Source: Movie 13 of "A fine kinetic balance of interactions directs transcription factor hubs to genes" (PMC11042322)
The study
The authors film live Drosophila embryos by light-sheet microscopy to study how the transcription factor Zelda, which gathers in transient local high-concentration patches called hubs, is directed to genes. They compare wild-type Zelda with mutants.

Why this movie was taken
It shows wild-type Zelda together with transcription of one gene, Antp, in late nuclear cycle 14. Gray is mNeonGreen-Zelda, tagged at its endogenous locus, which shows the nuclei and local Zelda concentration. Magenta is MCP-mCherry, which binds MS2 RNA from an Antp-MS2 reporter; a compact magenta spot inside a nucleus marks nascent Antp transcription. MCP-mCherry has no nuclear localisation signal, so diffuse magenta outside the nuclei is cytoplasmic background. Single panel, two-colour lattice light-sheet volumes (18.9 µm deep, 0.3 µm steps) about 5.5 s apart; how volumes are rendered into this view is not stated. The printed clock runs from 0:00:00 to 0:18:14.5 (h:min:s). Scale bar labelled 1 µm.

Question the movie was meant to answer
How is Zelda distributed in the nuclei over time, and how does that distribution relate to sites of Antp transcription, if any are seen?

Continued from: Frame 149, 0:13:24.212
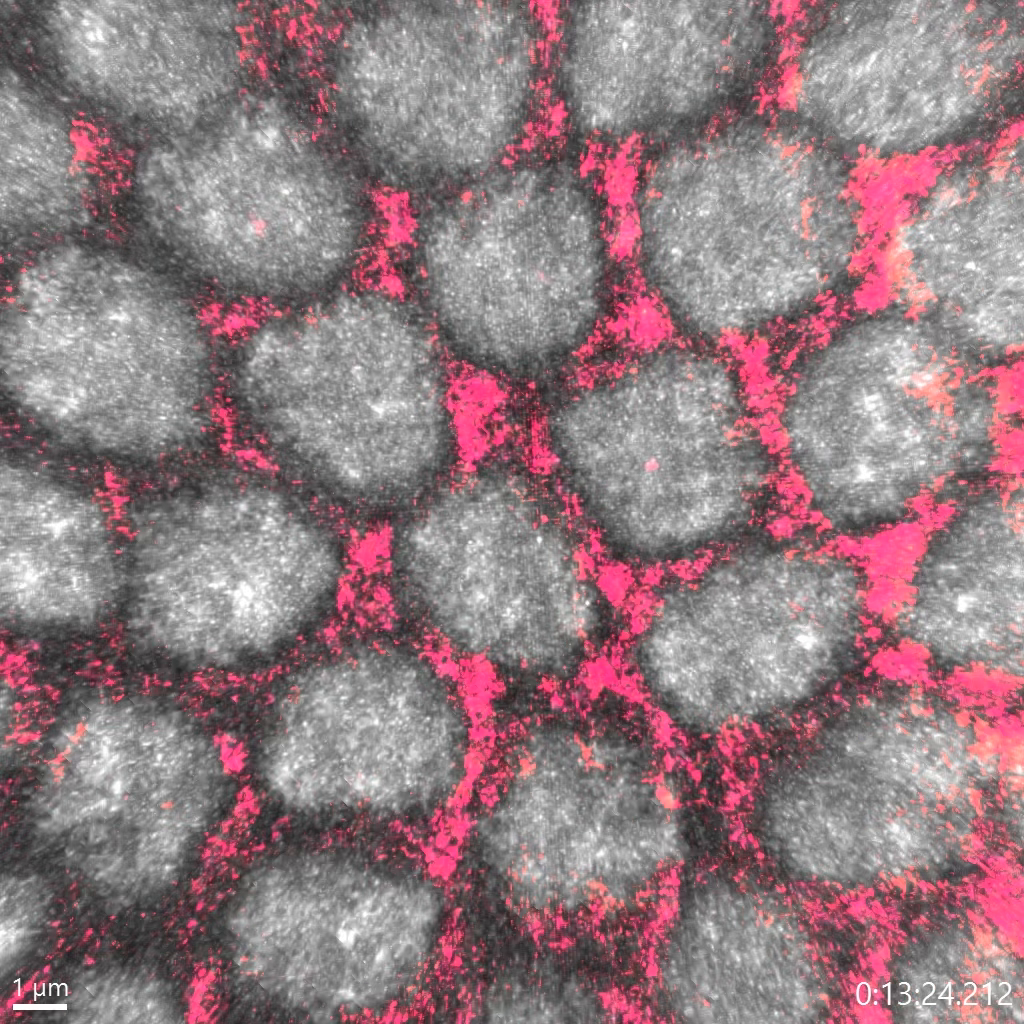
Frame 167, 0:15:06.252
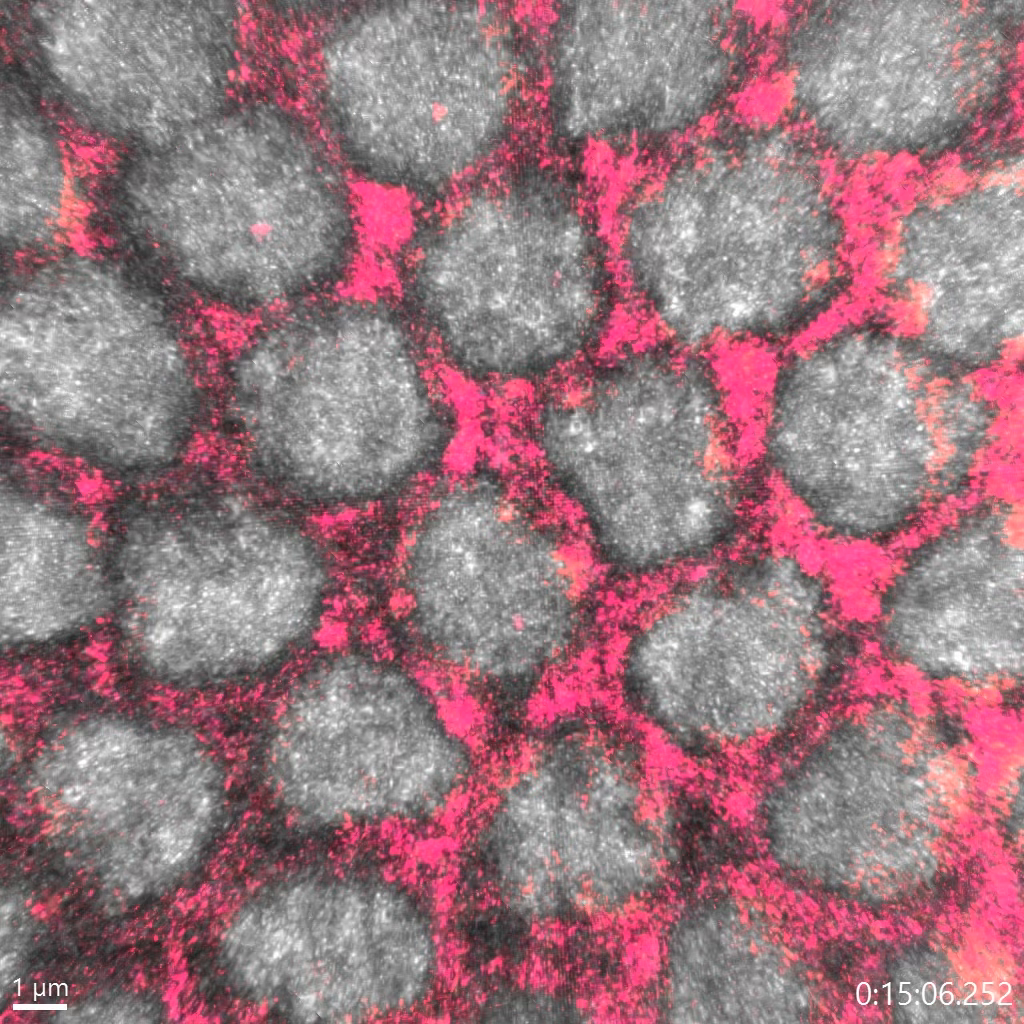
The central nucleus's Antp locus has resumed firing, so its silence from 12:51 was a pause or a move out of view rather than a permanent shutdown. Its MCP spot reappears by 13:58, fluctuates, and is clear at 15:06, probably as polymerases load again. The first locus is active in most volumes from about 13:35 to 15:00, its spot now nearer one side of the nucleus, and is faint at 15:06. The locus between the central and right-hand nuclei goes the other way: it is clear at 14:09–14:15 and 14:43, faint by 14:49 and undetectable at the end. The left neighbour of the nucleus above the first keeps a firm spot, and the nucleus above the first, quiet for much of the interval, fires strongly again from 14:49. Both had fired earlier, so this is renewed or rising output rather than new recruitment.

Zelda again builds its compact hub near the lower edge of the nucleus between the central and right-hand ones at 14:43–14:49, and there is one there at 15:06, about 1 µm from the Antp locus while its spot fades. In the first nucleus, Zelda patches lie within about 0.5 µm of the active spot at 13:52 and 14:15, and touch it at 14:09, but are gone by 14:26 while the spot persists. Contacts at this locus are therefore brief, and firing outlasts them.

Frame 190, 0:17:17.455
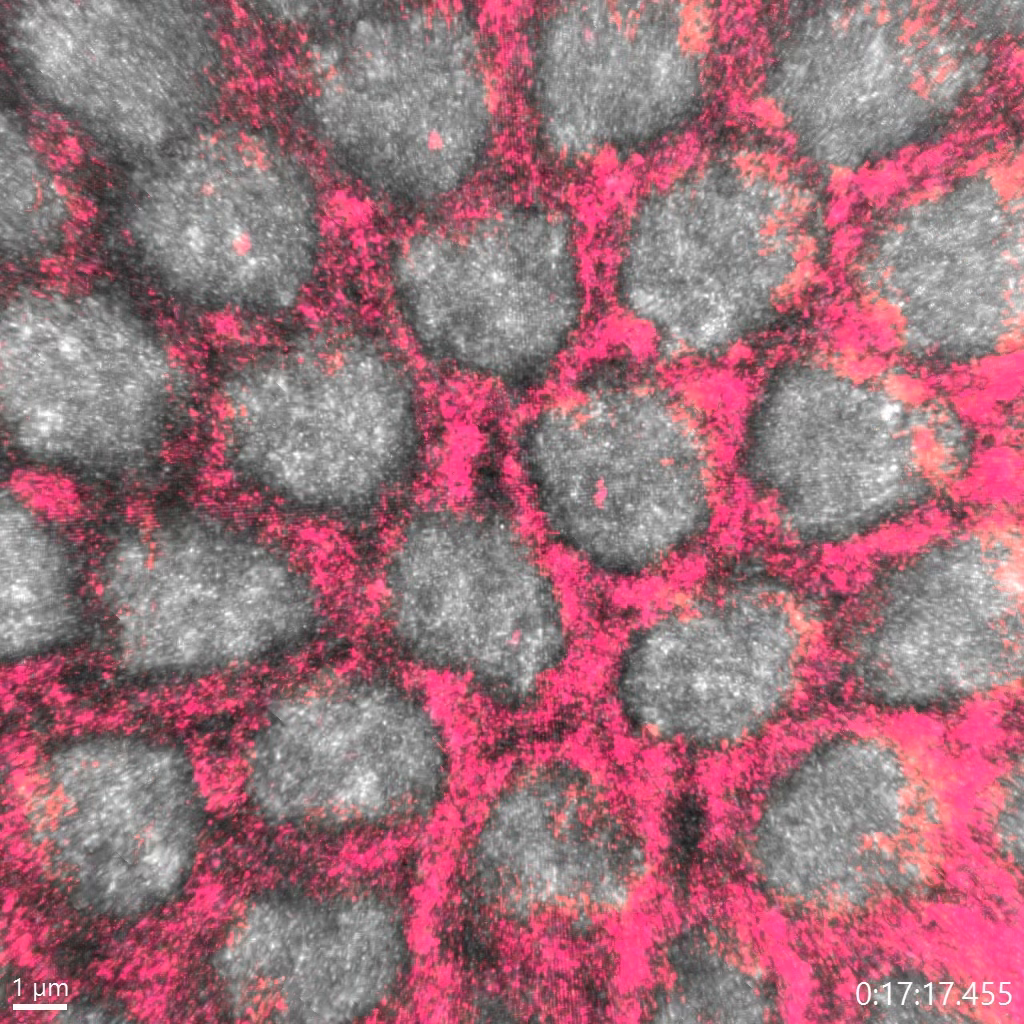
The Antp loci keep firing out of step. In the nucleus between the central and right-hand ones, the MCP spot returns and is clear from 15:52 to 16:09, missing for one volume at 16:15, strong at 16:20–16:26, undetectable from 16:32 to 16:55, and strong and elongated by 17:17. The gap of about 30 s could be a real pause; the single missed volume is more likely movement in depth. The first locus is intermittent and now lies close to the nuclear edge, with spots at 15:23, 15:58 and 16:20–16:43, and none convincing by 17:17. The central locus is mostly faint but shows again at 16:37–16:43 and weakly at 17:17. The left neighbour of the nucleus above the first now has the strongest, most persistent spot; the nucleus above the first flickers, is lost near 16:32 and recovers.

In the nucleus between the central and right-hand ones, Zelda shifts from the interior at 15:29 to the lower edge by 16:32, when no spot is clear, and is more even by 17:17, when Antp fires. A large hub and firing therefore remain uncoupled there. In the most persistent locus, small Zelda patches lie beside the MCP spot at 15:23, 16:03, 16:32 and 17:17. This repeated association suggests a mildly Zelda-rich surrounding, but the same site was just as rich in earlier volumes with no detectable spot, so it need not reflect firing.

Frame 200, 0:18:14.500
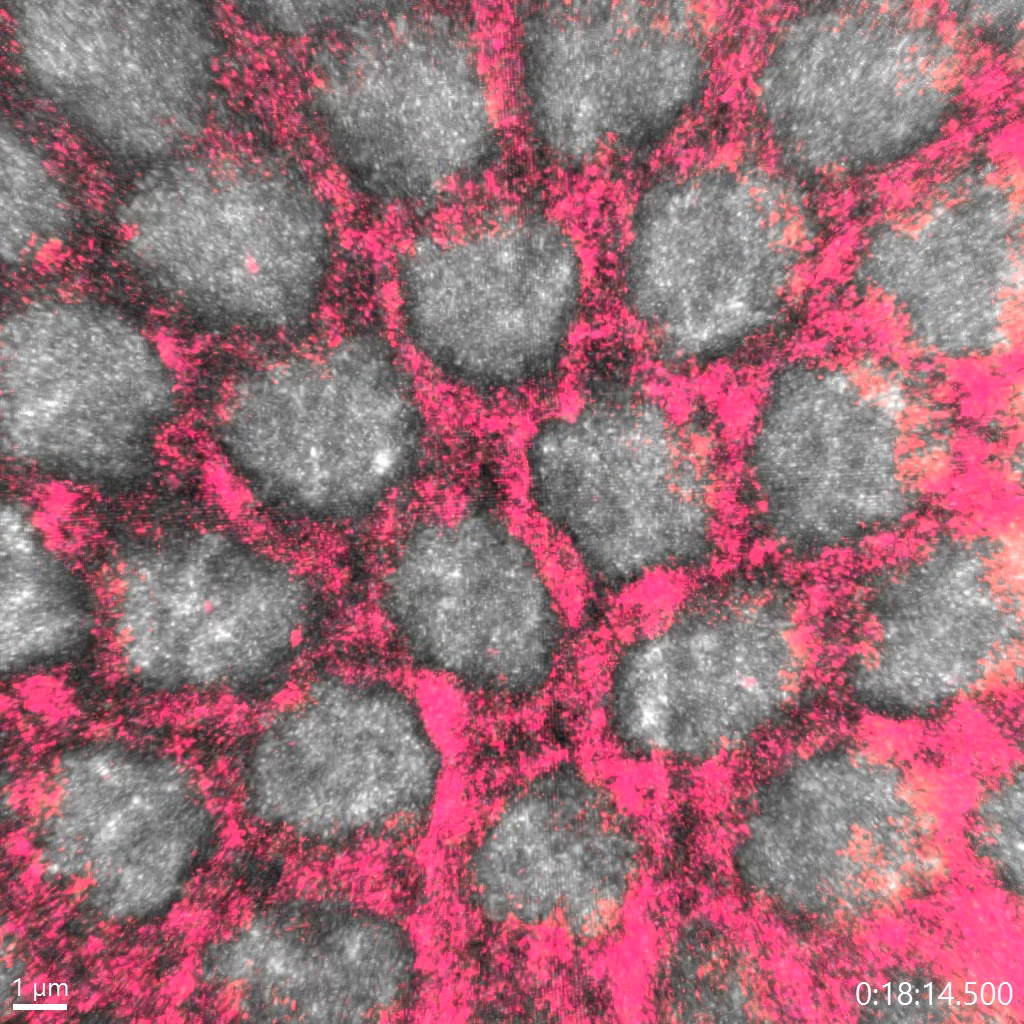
Antp loci are still firing out of step as the movie ends. The first locus shows no convincing MCP spot in this interval and the central one, visible at 18:03, ends weak. The nucleus between the central and right-hand ones misses a volume at 17:29, then shows its spot in most volumes to 18:09 before none is clear at 18:14. The left neighbour of the nucleus above the first keeps its spot, while the nucleus above the first, still detectable at 17:57, shows none at 18:14. Two further nuclei, left of the central one and right of and below it, show small new spots, probably fresh firing but not yet shown to persist.

The left-hand of these offers a suggestive hub-locus sequence. Zelda forms a strong hub there at 17:29–17:35, and a faint spot appears beside it at 17:40–17:46 as the hub spreads. The hub recompacts by 17:57, when the spot is again visible about 0.5 µm away, and softens by 18:14, when the spot is clear. A passing hub might have helped start transcription, but one case could be chance. In the other new nucleus, the large hub lies across the nucleus from the spot, and the most persistent locus still has only small Zelda patches beside it, as at 17:57. Large hubs therefore remain poor predictors of Antp firing, though brief contacts remain possible.

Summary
Zelda stays in interphase nuclei throughout, as a diffuse pool with fine puncta and larger hubs, most of which stand out for only 5–10 s. From other work, Zelda molecules stay bound for only seconds and hubs exchange continually [PMC6307861], so a hub is probably a crowd of exchanging molecules. Antp transcription, reported by MCP on nascent MS2 RNA, starts in one nucleus at 0:00, is hinted in the central nucleus from about 1:36, and is convincing in three by 6:23, with a fourth established by 8:34. The nucleus above the first and its left neighbour flicker from 8:18; the left neighbour becomes persistent from about 13:13 and the other strong by 14:49. A far-right nucleus joins by 9:01 and the nucleus between the central and right-hand ones by 12:13. Loci change out of step: the first weakens from about 12:00, recovers around 14:00–15:00 and shows nothing convincing by 17:17, while its newer neighbour is strong at 17:17. Changes lasting tens of seconds or more suggest independent polymerase loading under shared permissive inputs. Losses of one volume are too short for that and probably reflect movement in depth. At the end, two further nuclei show small, unconfirmed spots.

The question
Zelda is unevenly distributed in every nucleus, and its large hubs change within seconds, whereas Antp spots persist or recur for minutes. Active loci generally lack an outstanding, lasting hub. In a ring 0.15–0.3 µm around the spots, Zelda is within about 4% of matched positions at the first, central and two other loci, and about 4–6% higher in the right-hand nucleus, the nucleus above the first and its left neighbour; in these last two, the site is as rich without a detectable spot. Between the central and right-hand nuclei, one hub keeps returning from about 10:12 to 15:06, about 1 µm from the active locus. Brief contacts do occur: at the central locus as it brightens (4:55–5:06), at the first (13:52–14:15), and a hub before a new spot at 17:29–18:14. This resembles *hunchback*, where Zelda hubs visit the active locus transiently and peripherally [PMC6307861]. The movie answers partly: large hubs do not reliably mark firing, but MCP masks the spot itself, depth is unresolved, and silent loci are invisible.

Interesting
1. Loci move slowly while hubs jump: the first and central spots drift about 1 µm within their nuclei over the movie, and the left neighbour's stays put, yet hubs change sides within seconds. Chromatin may be confined while Zelda regroups around it, making whole-nucleus rotation a poor explanation for hub turnover. The returning hub near one nuclear edge suggests that some sites favour Zelda gathering. Moderately sure; track a DNA-tagged Antp locus and Zelda in three dimensions.

2. Active nuclei show one clear spot each. Perhaps only one allele carries MS2, or paired homologues appear as one; the genotype is not given. Sure of the pattern, unsure of the cause; compare one- and two-copy reporter embryos and label both alleles.

3. Nuclei are round and tightly packed at 0:00 but smaller in outline (on average about 9.3 to 7.2 µm² by the printed scale), less regular and separated by wider MCP-filled gaps by 15:06–18:14, after the whole field has shifted together by roughly 2 µm. Some outlines shrink far more than others, which fits nuclei tilting or moving in depth during cellularisation or early tissue movements; phototoxicity is another possibility. Fairly sure of the change, not its cause; image membrane and nuclear-envelope markers, and vary light dose. This would also show whether depth shifts mimic pauses in firing.

